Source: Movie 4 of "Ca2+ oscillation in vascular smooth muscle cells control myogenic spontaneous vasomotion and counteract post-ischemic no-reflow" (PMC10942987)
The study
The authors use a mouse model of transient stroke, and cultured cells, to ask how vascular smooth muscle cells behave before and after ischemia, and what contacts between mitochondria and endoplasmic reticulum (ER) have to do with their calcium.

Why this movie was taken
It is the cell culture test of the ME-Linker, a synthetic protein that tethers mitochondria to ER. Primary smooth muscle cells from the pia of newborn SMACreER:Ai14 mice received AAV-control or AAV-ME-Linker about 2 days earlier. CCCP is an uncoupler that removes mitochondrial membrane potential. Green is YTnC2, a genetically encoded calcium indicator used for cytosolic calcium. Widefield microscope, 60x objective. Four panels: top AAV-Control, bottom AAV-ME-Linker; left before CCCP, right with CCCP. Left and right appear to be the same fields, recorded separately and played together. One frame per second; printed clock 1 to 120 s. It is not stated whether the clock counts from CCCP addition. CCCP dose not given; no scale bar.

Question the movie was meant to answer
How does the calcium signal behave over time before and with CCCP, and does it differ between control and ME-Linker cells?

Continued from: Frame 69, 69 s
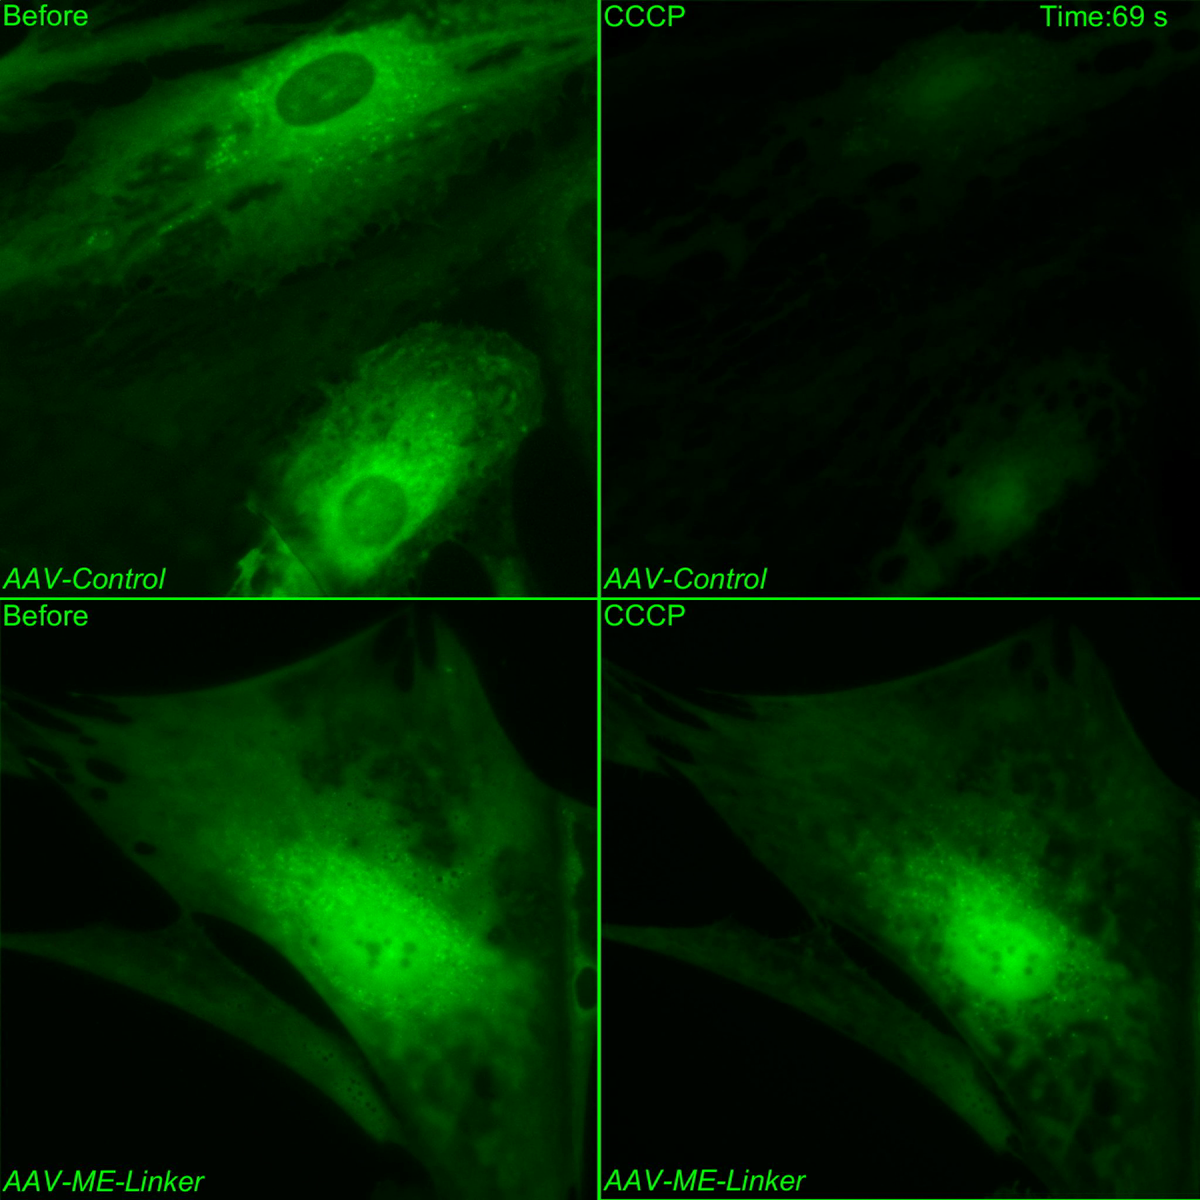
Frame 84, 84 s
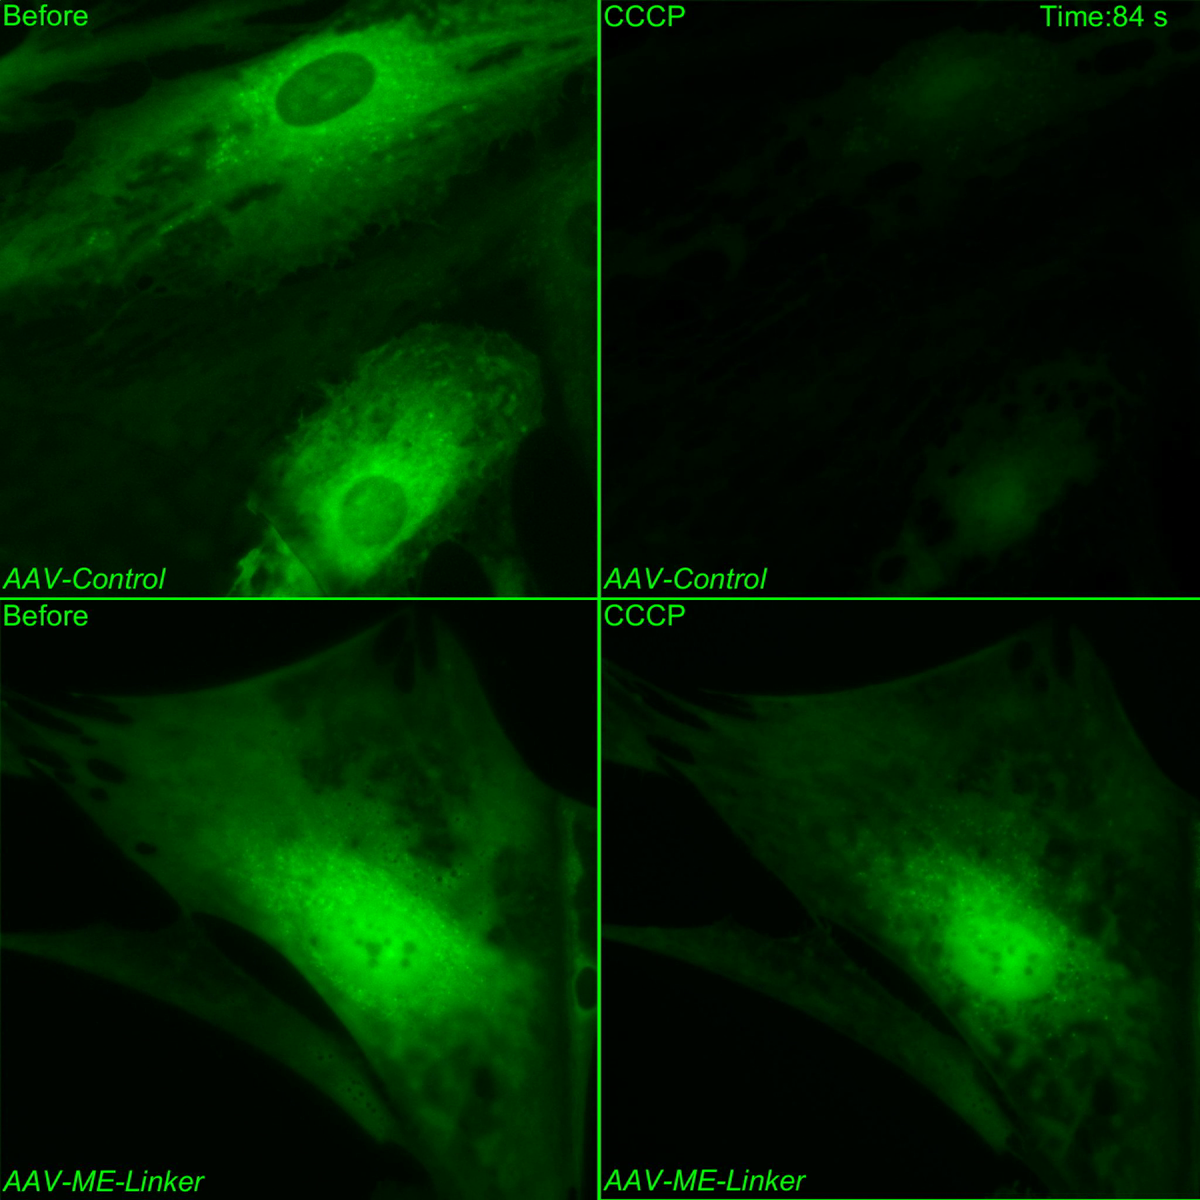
The untreated cells keep producing local calcium transients. In the ME-Linker culture, the slender cell's process tip fires again, peaking at 75 to 76 s and gone by about 80 s, at the site that fired at 6, 19 and 52 s. A site that recovers and fires at irregular intervals of 13 to 33 s fits a release or entry cluster limited by store refilling and channel recovery. The main cell's corner, raised since 68 s, settles by about 81 s, so this cell clears a rise more slowly than the slender one. In the control culture, one end of the upper cell more than doubles its signal at 75 to 76 s, a patch at its margin stays raised from 76 to 83 s, and the lower cell's cytoplasm on one side of its nucleus rises from 76 s and stays up. The two cultures are separate, so the shared timing is coincidental.

With CCCP, neither culture shows a strong transient. The control cells lose about another sixth around unmoving holes, which still cannot separate calcium clearance from bleaching, quenching or leakage. The main ME-Linker cell has now lost about 30% of its starting signal, nucleus and cytoplasm alike, and its slender neighbour about half, so signal is lost in this culture too, only more slowly than in control.

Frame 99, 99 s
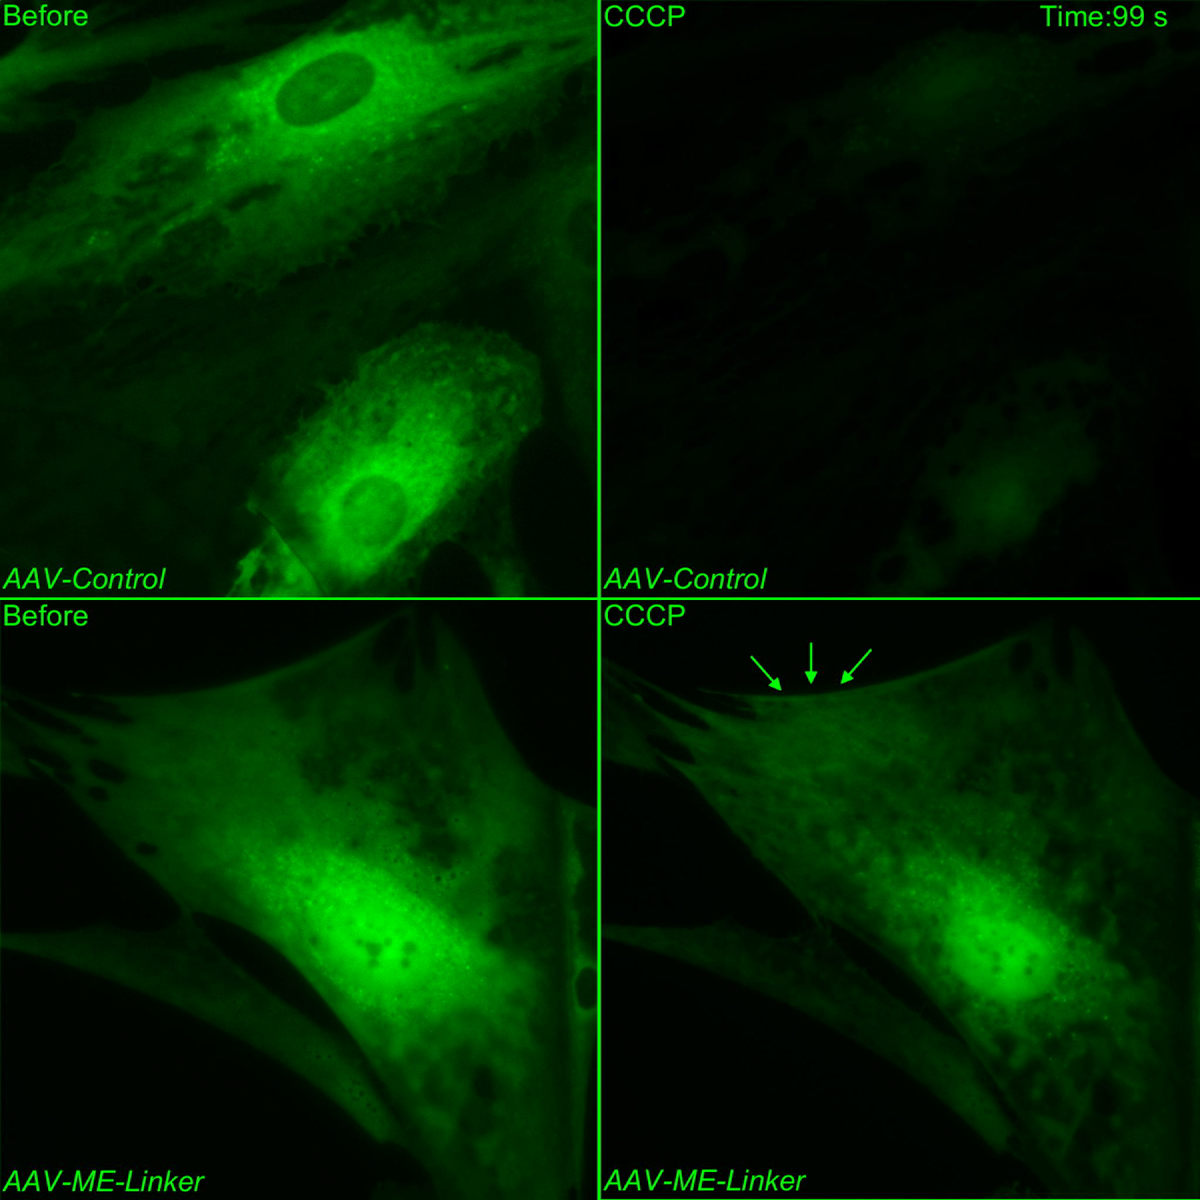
The CCCP-treated ME-Linker cell fires its strongest calcium transient, so it can still raise cytosolic calcium despite the uncoupler. YTnC2 brightens just inside the free edge from 86 s, at the site the authors mark with arrows and where a weak rise stood at 28 to 54 s, and nearly doubles by about 94 s. The rise reaches cytoplasm nearer the nucleus 3 to 4 s later and shrinks on the way, to about a tenth there, and the nucleus itself does not brighten. A signal that weakens with distance fits diffusion from a local source better than a self-renewing wave of ER release. Ten seconds of build-up suggests prolonged entry or release. By 99 s the edge has clearly weakened, so some clearance still works. If CCCP has fully depolarized the mitochondria, tethering probably does not help through their calcium uptake; preserved ER stores are one guess.

The CCCP-treated control cells only dim further. Before CCCP, the slender ME-Linker-culture cell fires at 93 s from the end beside the main cell, the opposite end from its earlier tip flashes, so it has more than one active site. The lower control cell adds a stronger local rise at 94 to 97 s on the side already raised.

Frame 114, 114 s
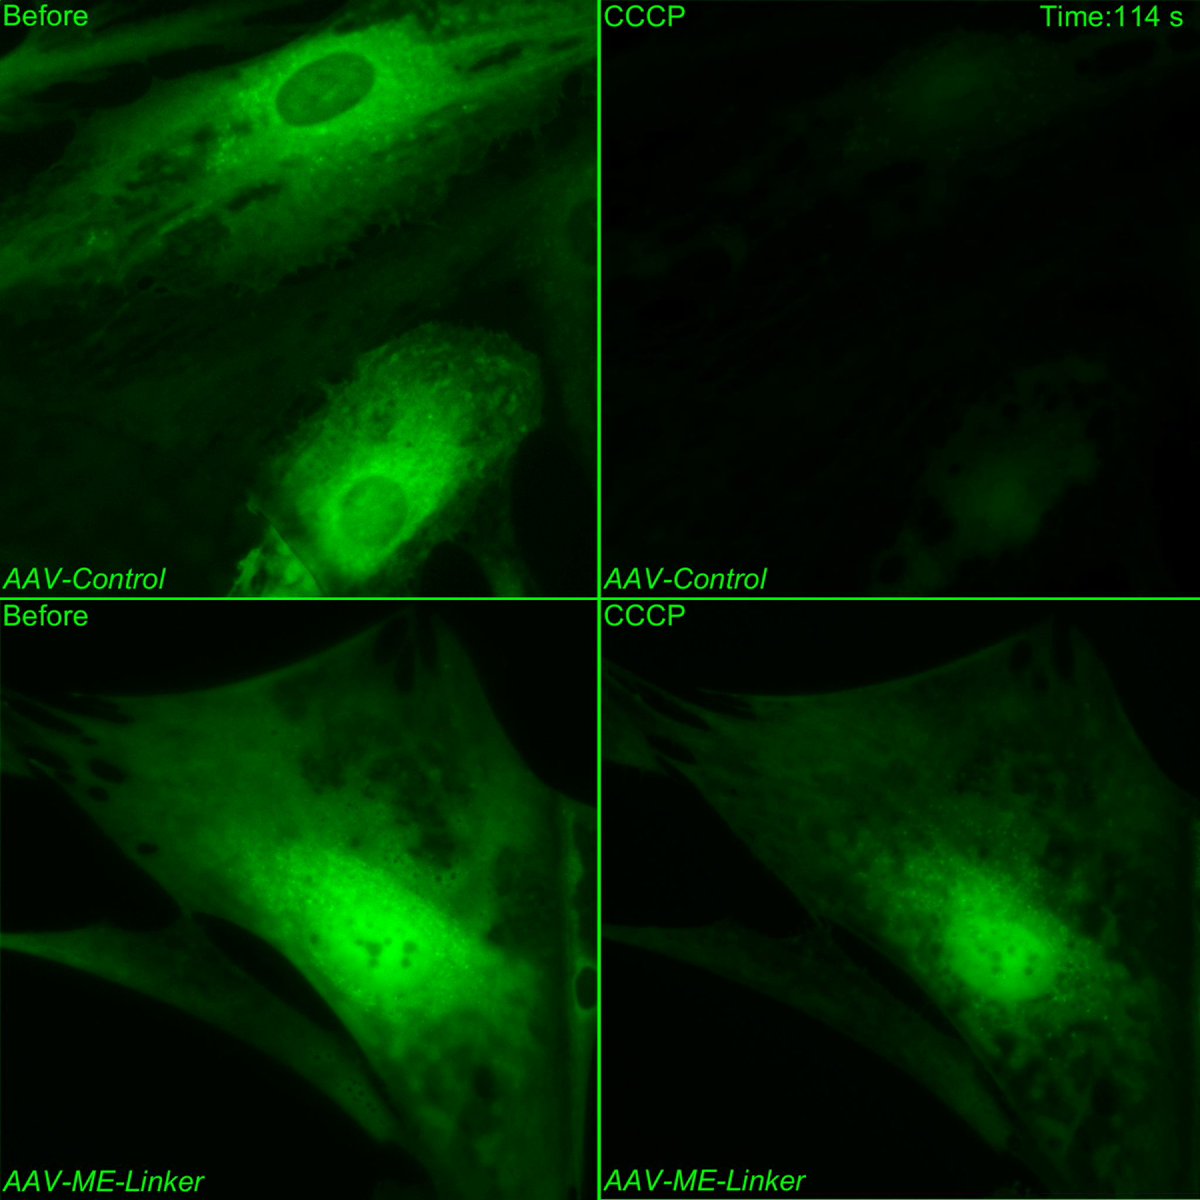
The CCCP-treated ME-Linker cell clears its calcium transient. YTnC2 at the free edge falls to half of its rise by about 101 to 103 s and is back to its earlier level by about 112 s, while the edge stays put and the nuclear region only continues its slow dimming. A regional fall after a rise points to calcium removal rather than bleaching or movement, so ER or plasma membrane pumps probably still have some ATP, perhaps from glycolysis. The fall takes close to 20 s, with a half-time of about 8 s, against about 4 s at the untreated slender cell's tip. Impaired mitochondrial uptake could slow it, but so could the larger area or continued release. The slender neighbour with CCCP only fades smoothly, with no rise of its own.

The CCCP-treated control cells remain faint, with no visible transient. The untreated cells stay active: one end of the upper control cell flashes at 102 s and the cytoplasm between that end and its nucleus at 110 s, the main ME-Linker cell flashes near its upper edge at 101 s, and the slender cell's tip fires again at 112 to 113 s. Local signaling is thus frequent before CCCP, weak or rare in one treated ME-Linker cell, and not seen in treated control cells.

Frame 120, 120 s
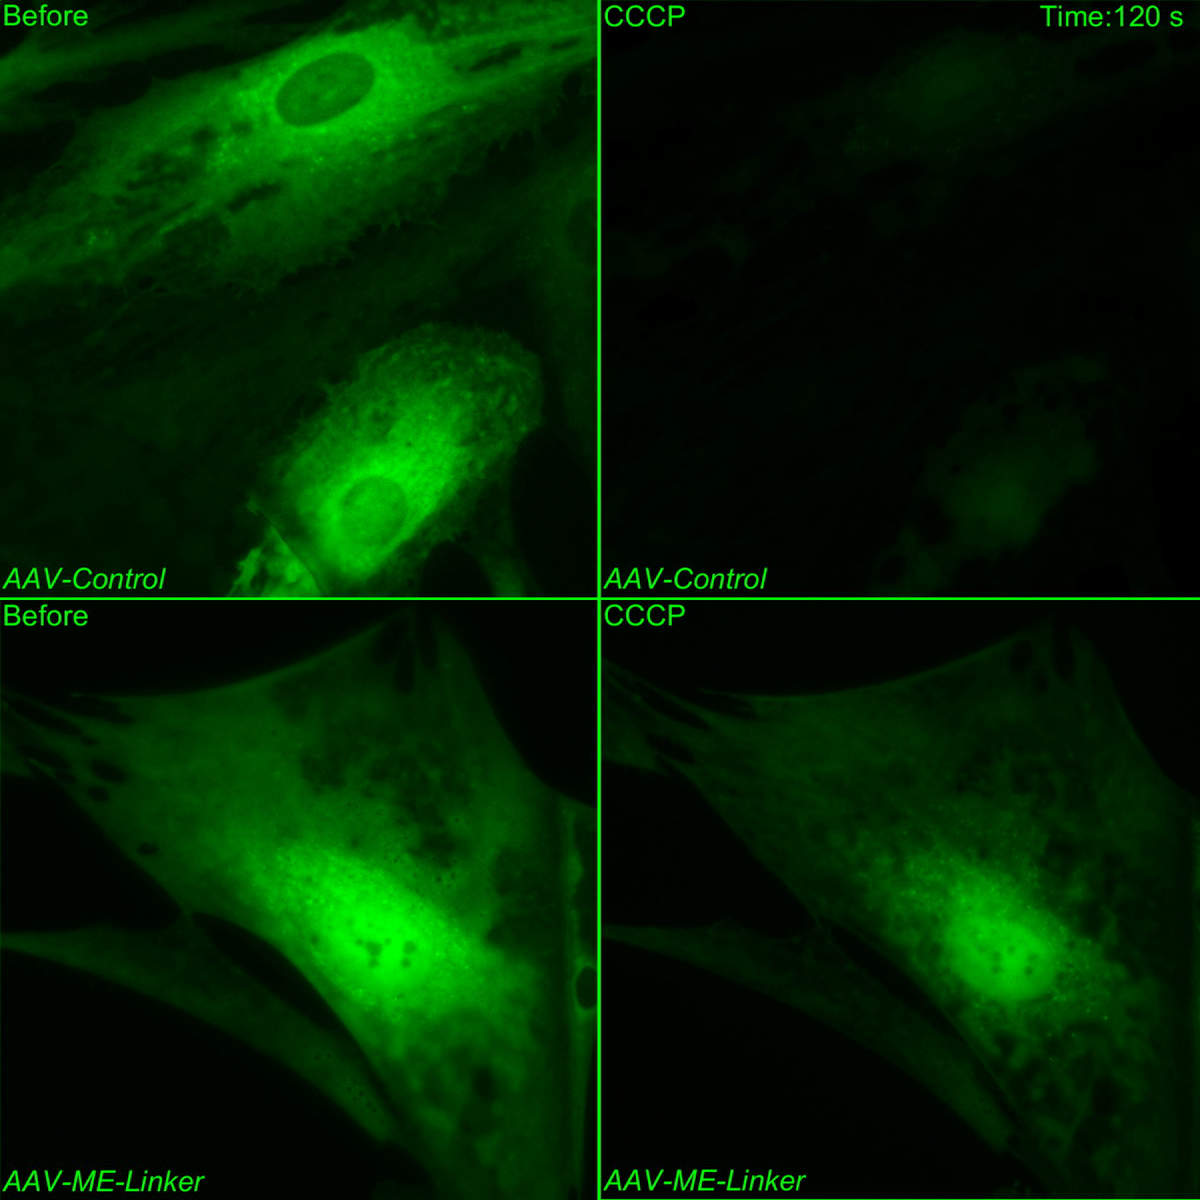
The untreated lower control cell brightens broadly by several percent between 115 and 120 s, a mild rise rather than a flash, and one side of the untreated main ME-Linker cell rises slightly too. The CCCP-treated ME-Linker cell shows no further event: its free edge is quiet and its signal, about 60% of the start, keeps falling slowly in nucleus and cytoplasm together.

The CCCP-treated control cells end at about a sixth of their starting signal, without a visible transient in the whole recording. Both cells and both compartments lost the same fraction, which fits a process affecting all the indicator alike. YTnC2 without calcium is nearly dark, so falling calcium could produce such a loss; acid quenching alone is less likely, because with the calcium-bound indicator's pKa of about 5.8 (PMC10626279) it would need a cytosol near pH 5. Bleaching alone is unlikely if illumination matched, since the untreated cells ended brighter than they began. Indicator loss from damaged cells remains possible. Granules near the upper cell's nucleus now stand out as the diffuse signal goes, so some signal in or on organelles survives longer.

Tethering may have preserved ER stores or cell integrity, but these few cells and an unratioed indicator cannot show which, and mitochondrial potential was not measured here.

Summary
Pial smooth muscle cells set cytosolic calcium by balancing ER release and membrane entry against pumping and mitochondrial uptake. Before CCCP, this balance produced frequent local transients in both cultures. The slender ME-Linker-culture cell fired at its process tip at 6, 19, 52, 75 and 112 s, at its middle at 66 s and at its opposite end at 93 s; the main ME-Linker cell fired at 38, 68 to 81 and 101 s. The upper control cell fired at several sites, including 36, 46, 53 to 61, 75 and 110 s, and the lower one rose from 76 s. Underneath, nuclear YTnC2 in the main untreated cells rose by 19 to 31% by 120 s.

With CCCP, control cells were already riddled with holes at 1 s, with bright nuclear regions. They faded to a quarter of their signal by 69 s and a sixth by 120 s, by the same fraction in nucleus and cytoplasm, without a visible transient. The main ME-Linker cell kept its outline and about 60% of its signal. Its free edge showed a weak rise at 28 to 54 s and a strong one from 86 s, which spread inward while weakening and was cleared by about 112 s.

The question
The movie answers partly. Before CCCP, both cultures show many brief local transients on a slowly rising signal. With CCCP, control signal falls smoothly (1, 24, 69 and 120 s) and no transients are seen, although ones as strong as those before would still have shown. The main ME-Linker cell dims much less and raises calcium twice at one site (39 s; 86 to 112 s, arrows), more slowly than untreated cells do. The response therefore differs between these cells. Whether tethering causes this is not shown: each condition has one field and few cells, and the slender ME-Linker-culture cell loses about 60% of its signal. Control dimming could be falling calcium, bleaching or indicator loss, with acid quenching alone less likely. CCCP's onset was probably missed, and contacts and mitochondrial potential were not measured.

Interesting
1. The control nuclei change from darker than the surrounding cytoplasm before CCCP to the brightest region with it (1 s), and this contrast stays fixed while the signal falls sixfold. The perinuclear granules are hidden at 1 s but emerge near the upper nucleus by 60 to 120 s as the diffuse signal fades. The reversal is certain, its cause is not; a fixed ratio favours cell shape or indicator distribution over a nuclear calcium gradient. A calcium-insensitive protein co-expressed with a ratiometric nuclear indicator, imaged confocally through CCCP addition, would separate these.

2. The untreated cells' nuclei and cytoplasm brighten, mostly after 39 s, while the control cells' granules fade (1 versus 69 and 120 s). Resting calcium may climb under illumination while indicator trapped in organelles bleaches. I am fairly sure of the change and unsure of the explanation. Varying light dose, removing external calcium and labelling lysosomes and ER would test it.

3. The untreated slender cell's tip fires five times, 13 to 37 s apart, and the CCCP-treated ME-Linker cell reuses one edge site. Each may hold a cluster of release or entry channels. The recurrence is certain, the source unknown. Ryanodine, IP3-receptor or calcium-channel blockers, with faster imaging, would identify it.

